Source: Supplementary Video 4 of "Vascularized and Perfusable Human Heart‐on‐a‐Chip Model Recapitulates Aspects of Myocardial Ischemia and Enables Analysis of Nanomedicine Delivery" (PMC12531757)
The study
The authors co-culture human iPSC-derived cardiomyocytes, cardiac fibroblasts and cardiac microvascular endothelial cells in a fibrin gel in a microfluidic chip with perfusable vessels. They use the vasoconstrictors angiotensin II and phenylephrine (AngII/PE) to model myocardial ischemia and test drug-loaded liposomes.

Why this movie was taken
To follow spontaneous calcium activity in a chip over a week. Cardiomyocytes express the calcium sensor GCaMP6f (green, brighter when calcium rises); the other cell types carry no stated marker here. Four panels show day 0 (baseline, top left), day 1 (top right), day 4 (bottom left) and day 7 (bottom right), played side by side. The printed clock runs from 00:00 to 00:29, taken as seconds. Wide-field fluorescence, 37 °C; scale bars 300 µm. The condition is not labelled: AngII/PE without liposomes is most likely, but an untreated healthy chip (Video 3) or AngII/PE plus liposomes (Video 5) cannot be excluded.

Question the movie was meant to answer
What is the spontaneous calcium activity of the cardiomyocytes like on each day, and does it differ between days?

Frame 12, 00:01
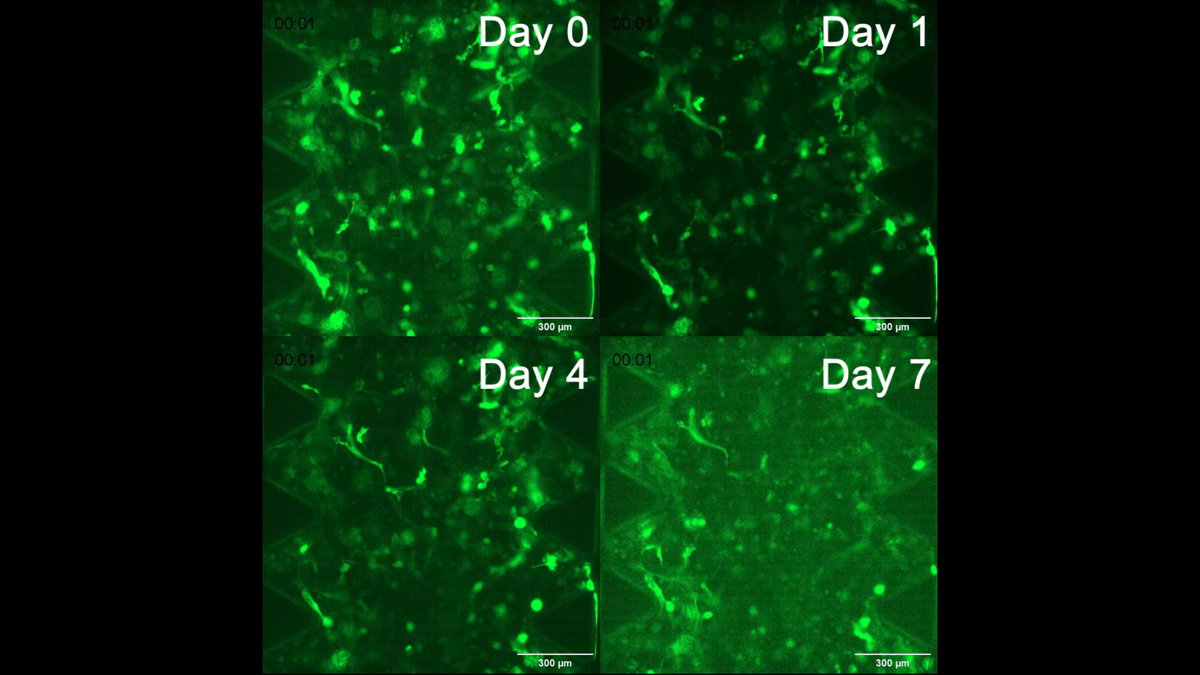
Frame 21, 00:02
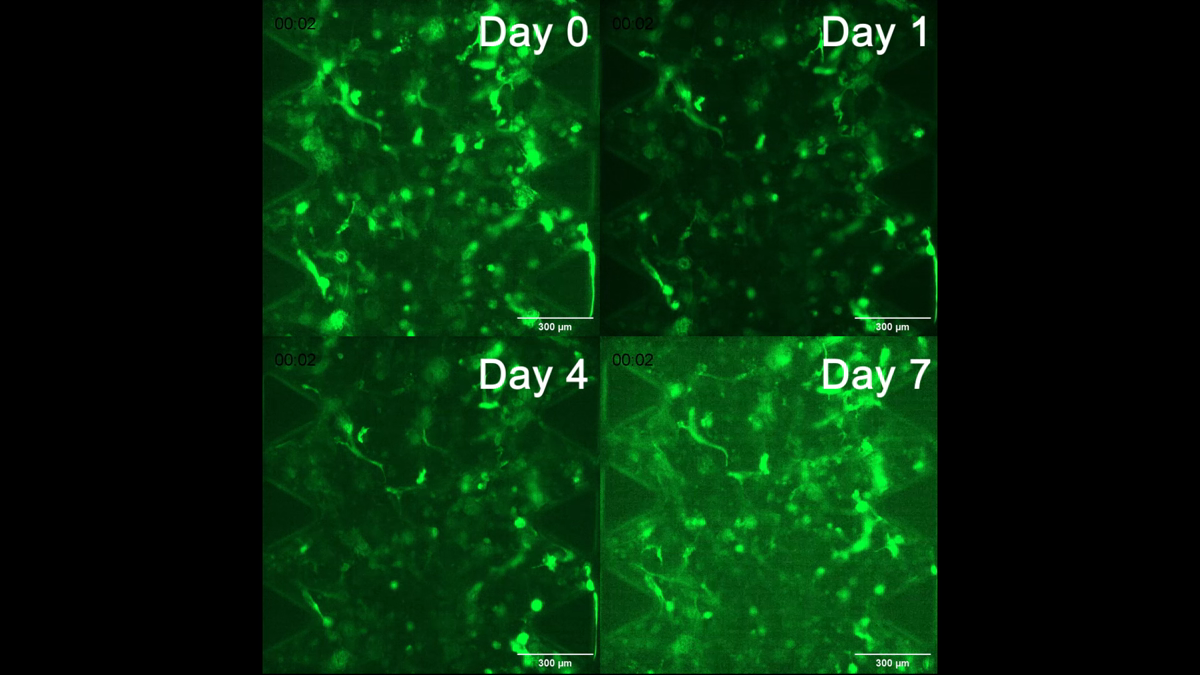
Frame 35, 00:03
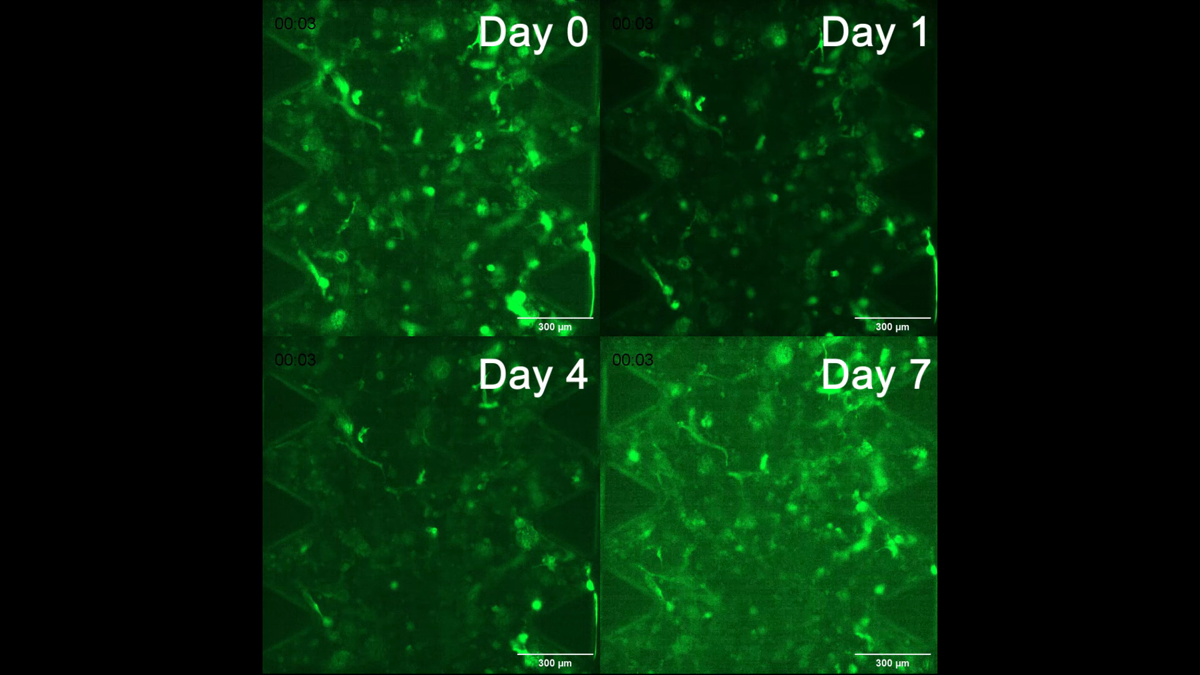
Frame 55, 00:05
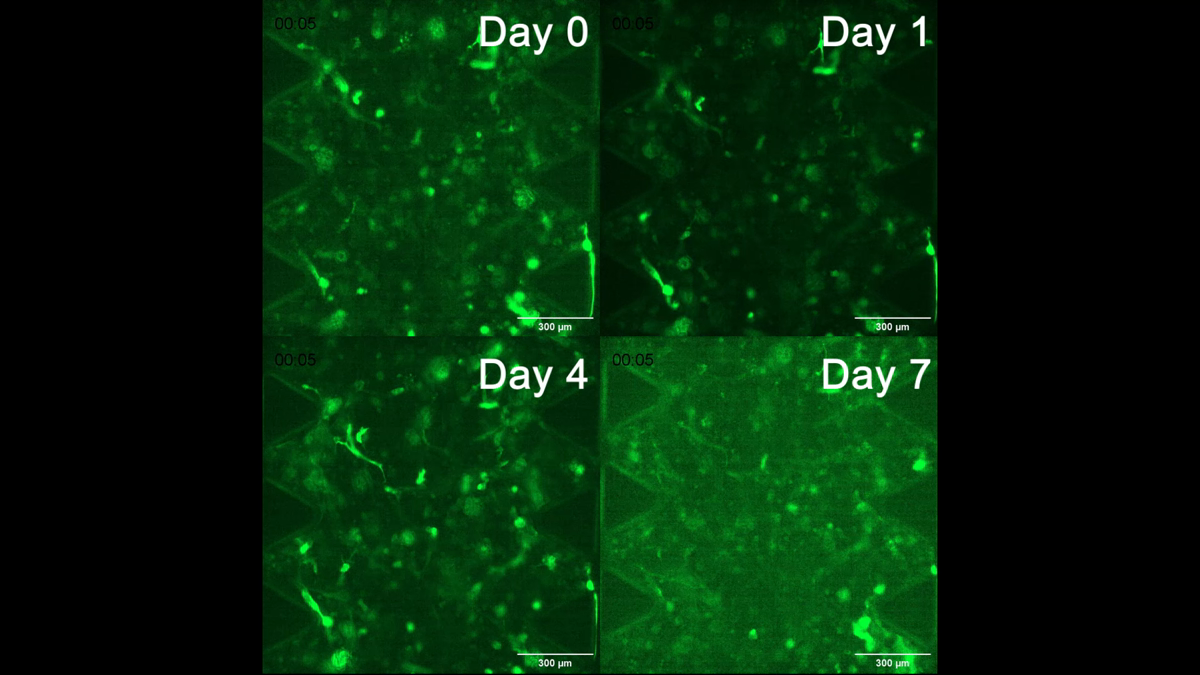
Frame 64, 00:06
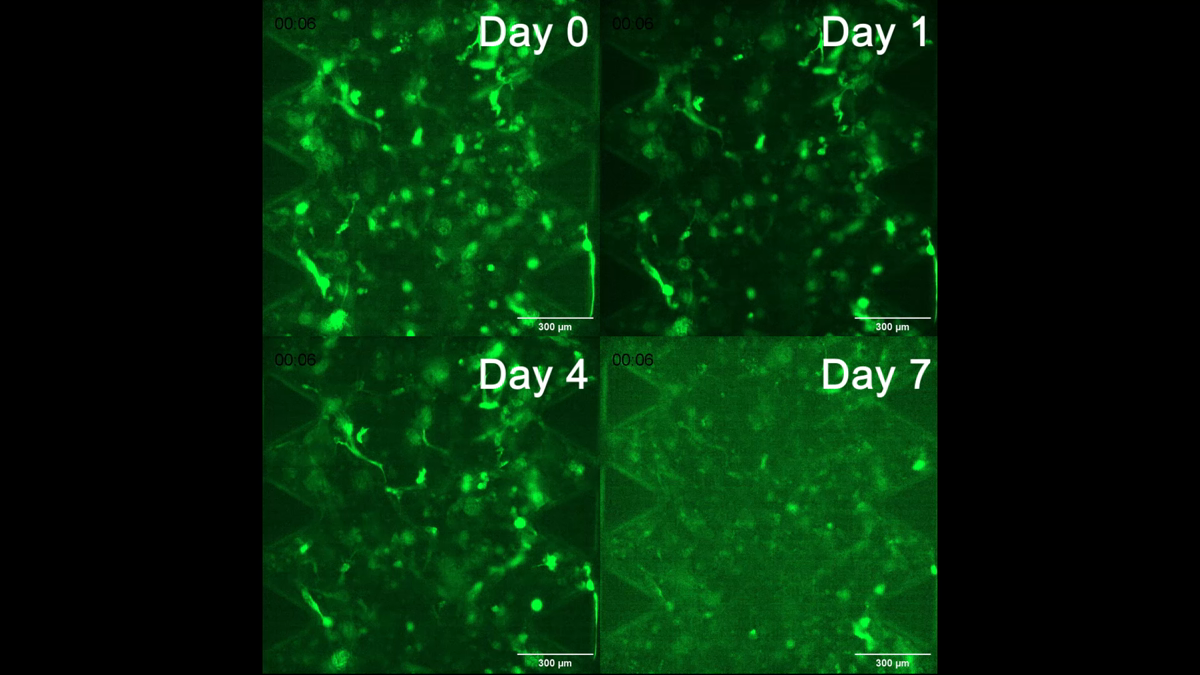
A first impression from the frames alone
Beat origin moves from left to right within one recording, and the left group goes silent after a single beat. Frames: on day 7 the lower left group starts one wave (frames 9-26). The next five beats (about frames 77, 133, 188, 244 and 300) start beside the right post. The long and forked cells stay dim for more than 27 s. Their strong first beat shows that they were alive, in focus and expressing GCaMP6f. Inference: the left site may have slowed to a period longer than 27 s, stopped, or fired only because of an input from below the view. A switch of dominance caught in 30 s is unusual after days 0, 1 and 4 with a stable left origin.

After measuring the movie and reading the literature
Left heart cells fire once, then ignore neighbours
In one recording of one week-old heart chip, a patch of muscle cells lit up once and its neighbours lit up after it, but the next four of four complete waves from the neighbours stopped at about the same line and the patch stayed dark.

The claim rests on one recording of one chip, and the tests that would prove its cause (stimulating each side, a longer record, more chips) cannot be run from these files.

What is seen is clear. In the first day 7 beat, calcium rises at the lower-left post, then along the left, in the centre, and last in the star-shaped cells by the right post (onsets 5.0, 8.7, 14.1 and 17.4 frames). In the next 4 of 4 complete beats the order in centre and right is reversed, and the wave ends at about the same line. Response relative to the first beat drops from 0.91 to 0.06 between neighbouring columns, and 0 of 206 lower-left bins exceed 0.2. One round cell on the left keeps its own rhythm, so the silence belongs to the connected group, not to every left cell. Splice, drift and focus tests do not explain it.

Two parts of the first reading change. The Methods give 10 ms per image, and Figure 6B periods match the movies only at about that rate, so the silence probably lasts 2.8 s, not 27 s. A left focus beating every three seconds would look the same. And a change of leader is not enough: the left cells had about 70 frames to recover and on earlier days followed cycles of 52-64 frames, yet right waves entered in 0 of 4 beats. The forked cell is flat at the start while the right is still decaying, a weak hint that the left had already missed a beat.

I favour a weak border that lets waves out more easily than in, round a slow focus (about 45%). The mechanism is untested, and several measurements count against it. The star cells fired only 1.5 frames early in the first beat, so left and right may have coincided across a two-way block. Border delay is long on day 4 (7.3-7.6 frames) but shorter on day 7 (5.4), and a second route disagrees on day 1. Loss of excitability on the left is also open.

None of the other 11 panels has such a group, though one day 7 panel has two independent territories, as do the paper's AngII/PE kymographs. The paper does not describe origin or block. Moving origins are known from rat monolayers, human cultures and fibroblast-linked cells. What remains is a sharp example of a known kind, in one chip.

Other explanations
1. Left cells became inexcitable after beat 1 (about 20%). For: near-total silence. Against: beat 1 decayed to baseline and resting signal was not raised. Untested: excitability.
2. Block in both directions, with left and right firing almost together by chance (about 20%). For: the star cells were only 1.5 frames early, and other2 day 7 shows such two-way independence. Against: in beat 1 rod and centre preceded the star cells, the reverse of 4 of 4 later beats.
3. Input from below the field started the left beat, with a border as in the favoured account or another route (about 13%). For: earliest onset at the lower-left edge. It does not by itself explain 4 of 4 failed entries.
4. Splice, focus, bleaching or drift (about 2%): tested and not supported.
5. A plain switch of dominance, as the first reader put it: true as description, but a faster right pacemaker with an open border should have driven the left; it did so in 0 of 4 complete beats.

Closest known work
Nearest, PMC4452796 (opened, passages): calcium mapping of neonatal rat monolayers, in which several initiation sites take over in turn within a recording (2.8 sites on PDMS, 1.3 on glass). Same: the origin moves within seconds. Left as new: in the human 3D chip, the former leading area stays dark in 4 of 4 complete beats led from elsewhere, with a sharp edge.
PMC9135279 (opened, passages): software that defines and counts pacemaker translocations over 500 µm in human stem-cell cardiomyocyte cultures. Same: origin shift is established. Different: no block line in the passages read.
PMC3123623 (opened, passages): cardiomyocytes joined by fibroblasts conduct slowly and lose synchrony for fewer than 30 beats. Same: intermittent weak coupling. Different: single-cell networks; no one-way block in the passages read.
PMC6864514, PMC5874259, PMC5081362 (not opened, abstracts only): source-sink mismatch, functional block, myofibroblast slowing; leads only. Entrance block and parasystole are established cardiology, recalled and not searched for by name.

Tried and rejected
Small left transients locked to right beats: at most about 3% of beat 1 in lower-left and forked cells; the mid-left post limit is only 7% and noisy. Splices, repeated frames, drift, focus loss: not supported. A result against silence: a per-bin count gave 132 of 386 left bins above 20% and 52 above 30% later. That count uses an untriggered peak range, so noise and the independent round cell inflate it, and its area reaches the border; the triggered measure gave 0 of 206 in the lower-left group. A steady rise of border delay over days: not supported, because day 7 is below day 4 and the forked-cell route is negative on day 1. Silent groups in other panels: 0 of 11. Clock read as real seconds: judged unlikely.

